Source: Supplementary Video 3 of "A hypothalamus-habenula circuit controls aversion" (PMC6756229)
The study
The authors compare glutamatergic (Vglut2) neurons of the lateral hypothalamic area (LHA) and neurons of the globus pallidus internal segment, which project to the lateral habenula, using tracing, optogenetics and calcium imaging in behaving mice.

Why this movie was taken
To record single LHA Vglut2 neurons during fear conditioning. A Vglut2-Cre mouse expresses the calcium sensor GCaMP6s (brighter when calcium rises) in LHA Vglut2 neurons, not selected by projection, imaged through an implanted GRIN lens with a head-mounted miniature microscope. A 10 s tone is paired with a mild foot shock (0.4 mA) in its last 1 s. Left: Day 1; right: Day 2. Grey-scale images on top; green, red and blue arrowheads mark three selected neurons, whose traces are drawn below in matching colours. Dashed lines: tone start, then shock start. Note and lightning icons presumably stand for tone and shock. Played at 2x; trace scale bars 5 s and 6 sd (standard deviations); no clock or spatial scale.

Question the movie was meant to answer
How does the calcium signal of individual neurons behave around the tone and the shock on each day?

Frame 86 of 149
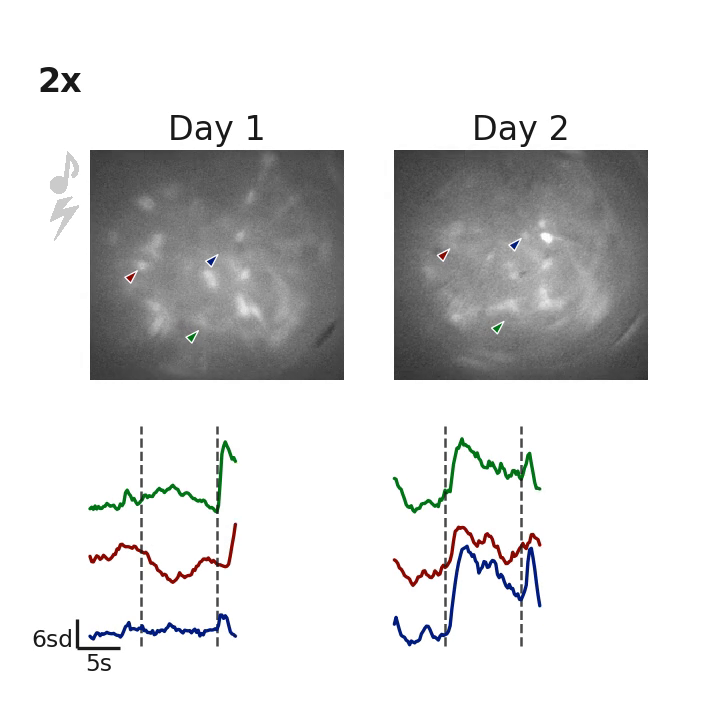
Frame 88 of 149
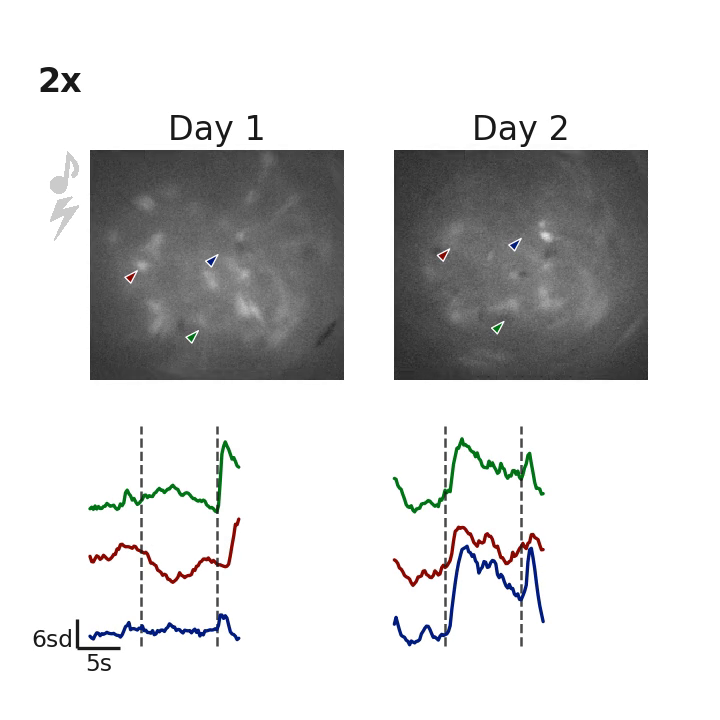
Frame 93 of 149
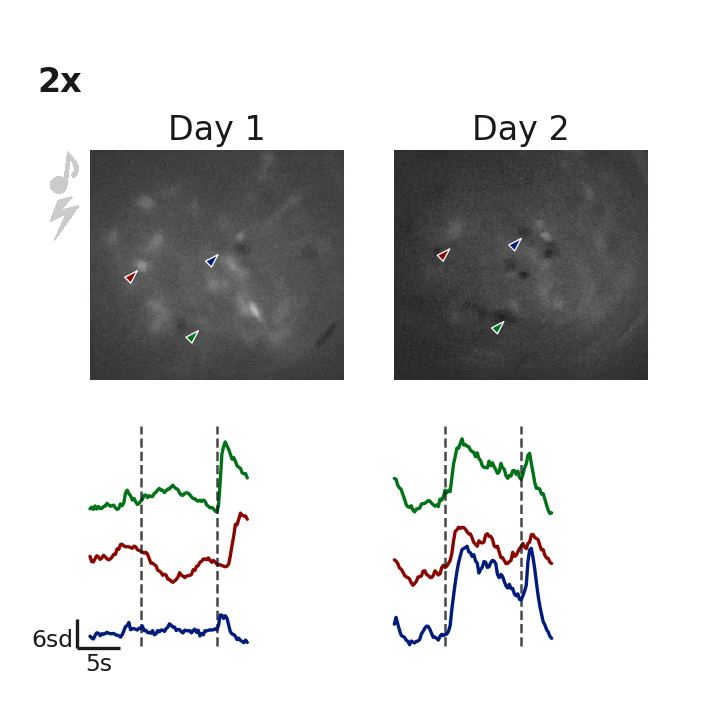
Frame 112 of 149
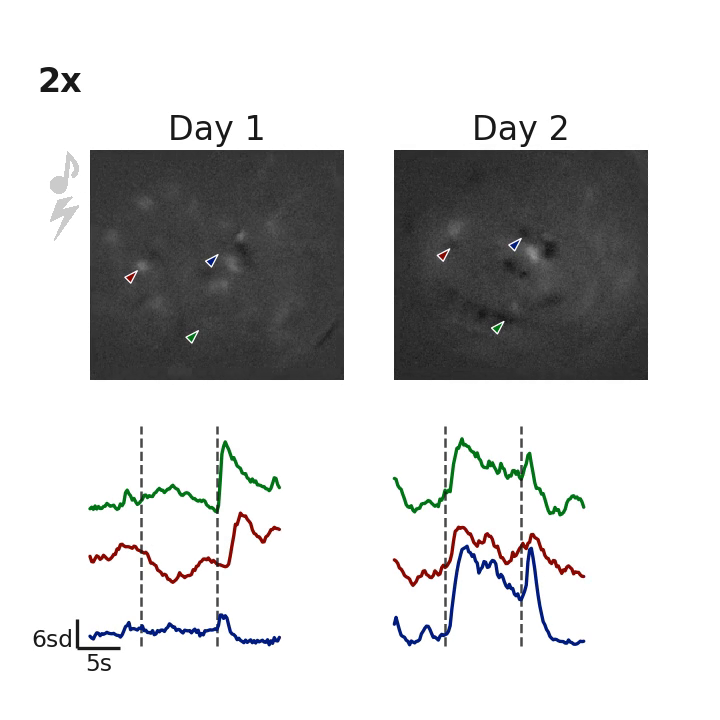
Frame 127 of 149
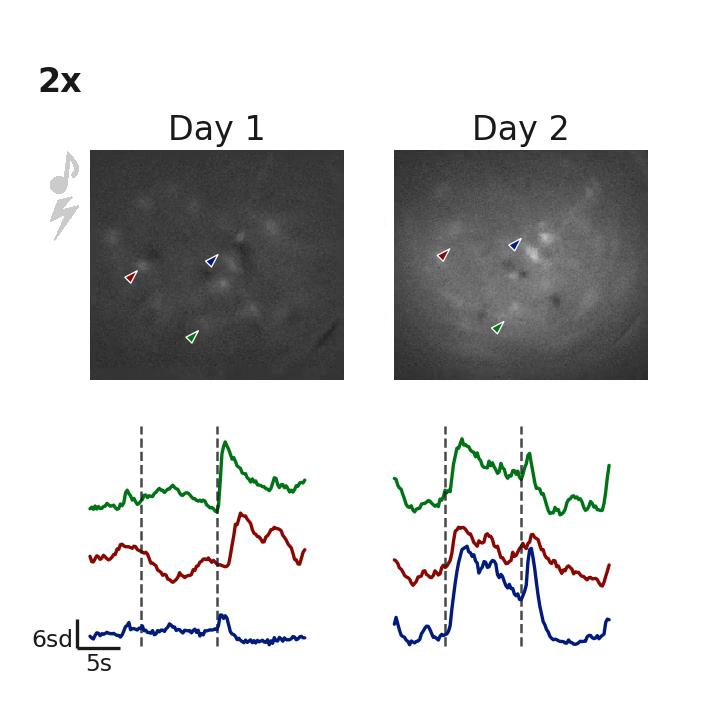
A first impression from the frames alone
After the shock the tone-active ensemble appears as a negative image, with a different neuron lit among the dark cells. Frames: many of the places that were bright during the tone (39-64) turn dark after the shock (93-123): the blue-marked cell, tissue at its partner, the two small central spots and the band near the green cell. Meanwhile a cell lying between the blue-marked neuron and its partner becomes the brightest object (98-115), and a spot beside the red arrowhead lights while the red trace sinks. The notes record the dark patches, but not that they largely match the tone-active places. Established: a dark spot in a reference-subtracted image is only below its reference. Inference: the tone ensemble may be silenced below its usual rate while neighbouring cells take over, as in local competition. Focus drift could also pair dark and bright spots, and haemoglobin absorption after arousal could darken some places. A simple sideways shift is less likely, because the unmarked cell toward the green-marked side keeps its place from frame 20 to frame 149.

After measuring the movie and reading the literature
Tone-active brain spots look dark after shock
In one trial in one mouse, all 12 hypothalamic spots that looked dark after a foot shock had been bright during the warning tone, but 11 of the 12 were no dimmer in plain brightness than before the tone, so the movie cannot tell silenced cells from resting cells seen against a brighter background.

Not testable here, and said first: there is no raw fluorescence, no calcium-independent channel, no depth-motion estimate and only one trial per panel. Silencing and competition therefore cannot be proved from this movie.

What is seen. In the Day 2 trial, 3-9 s after the shock, 12 of 12 dark places had been above their surround during the tone, against 1 of 13 bright places. The maps anticorrelate (late tone versus post r = -0.54; random shifts never below -0.13), with or without the central cluster, band and streak. The places reverse without moving. The negative is partial: 10 of 17 tone-bright places go dark.

What that means is open. In plain grey, 11 of 12 dark places are on average no dimmer than before the tone, while the field median rises from 36 to 55. The drawn traces follow local contrast before the shock, yet the blue and green ones do not show the dip it predicts afterwards. On Day 1, before the shock, 8 of 8 dark places lie, after approximate alignment, where Day 2 is tone-bright and later dark (maps -0.42 and +0.32). So darkness looks like the resting state of responsive places under a median reference (Methods). A peripheral streak unlike a cell also changes after the shock in 4 of 4 panels, so something non-neuronal changes too.

Evidence against this reading is real. All 12 places have lower contrast than before the tone. A later haze jump adds about equally to spots and surround, so unchanged grey under more haze would mean less cell signal. A rough matched-haze comparison also points that way. The streak tracks individual spots poorly, and the authors' rolling baseline could hide a dip. I put display plus optics at 55% and a true pause at 30%.

Competition is weak: blue falls before its neighbour rises, with two pairs and no causal test. In the one comparable movie the reversal does not recur (r = 0.03 and 0.09).

The source paper plots a post-shock dip in late trials (Fig. 4j,k; Fig. 5f,g) and a late-rising group (Fig. 5c,d), so the likely neural part is already in print as curves. The nearest other paper opened reports a post-shock fall in the anterior hypothalamic area. Only the spatial match is unreported in what I read, for one mouse and one trial.

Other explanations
A. True pause of tone cells below pre-tone activity (about 30%). For: 12 of 12 lower contrast, in place; points a and b; slow fall; dips after shock in CS-neuron traces (Fig. 4j,k trial 15; 5f,g trial 10). Against: 11 of 12 not dimmer in mean grey; blue and green drawn traces lack the dip; 0 of 1 repeat; streak changes in 4 of 4 panels.
B. Local competition (about 3%). For: two neighbour pairs (one cell, one spot) brighten beside dark ones. Against: blue falls before its neighbour rises; no causal test; a separate late-rising group (Fig. 5c,d) needs no competition.
C. Focus, tissue displacement in depth or haemoglobin alone (about 10%). For: streak; vessel-like band changes with cells. Against: video 4 Day 2 has the streak change without a negative image; weak streak-spot correlation.
D. Rigid sideways shift (under 2%). Shift terms explain 0.6% of the post map versus 31% for the inverted late-tone map; lower-right cell stays within about 2 px. Against my rejection: with the central cluster a +0.45 match exists at (17,-11) px; without it the best is 0.2.
E. Uniform haze divided by uneven f0 (under 1%): dark contrast does not deepen when haze jumps; slopes at tone onset are at worst -0.15 apart from none larger.

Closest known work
Nearest, opened: PMC6756229 (source). Same cells and task; plots the post-shock dip and a late-rising group. Left as new: only the spatial statement that 12 of 12 dark places in one trial were tone-active, whose cause is unresolved.
PMC11801231 (opened in passages): anterior hypothalamic area, miniscope, cue-shock conditioning; activity rises to shock and cue, then falls with grooming. Same: a post-shock fall in hypothalamus. Differs: area, indicator, behaviour-linked, no spatial reversal.
PMC11041652 (opened in passages): lateral habenula neurons excited or inhibited by shock, CS responses shift with learning. Differs: downstream area, no post-shock reversal of tone cells in passages read.
PMC10322719 (opened in passages): Esr1+ LHA-LHb neurons in aversion; no post-shock reversal in passages read.
PMC9518861, PMC7318612 (search openings only): motion alters fluorescence; activity-independent reference needed.

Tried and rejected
Rigid shift: regression, cross-correlation, centroids. Uneven-f0 haze: haze steps. One cluster driving it: removed. Frozen or repeated frames: every successive frame differs. Matched-haze comparison: it read lower grey after shock at most dark places (for example centre right 55 -> 22, dark patch 48 -> 19, band 45 -> 34), which favours a pause; I give it little weight because the pre set mixed the initial decay and tone onset and haze was 42 versus about 55. Streak versus spots within f90-149: weak. Positive control: map correlation is +0.83 between tone and late tone, and the place-counting finds 20 tone-bright places in video 4, where 3 go below -5 after shock.

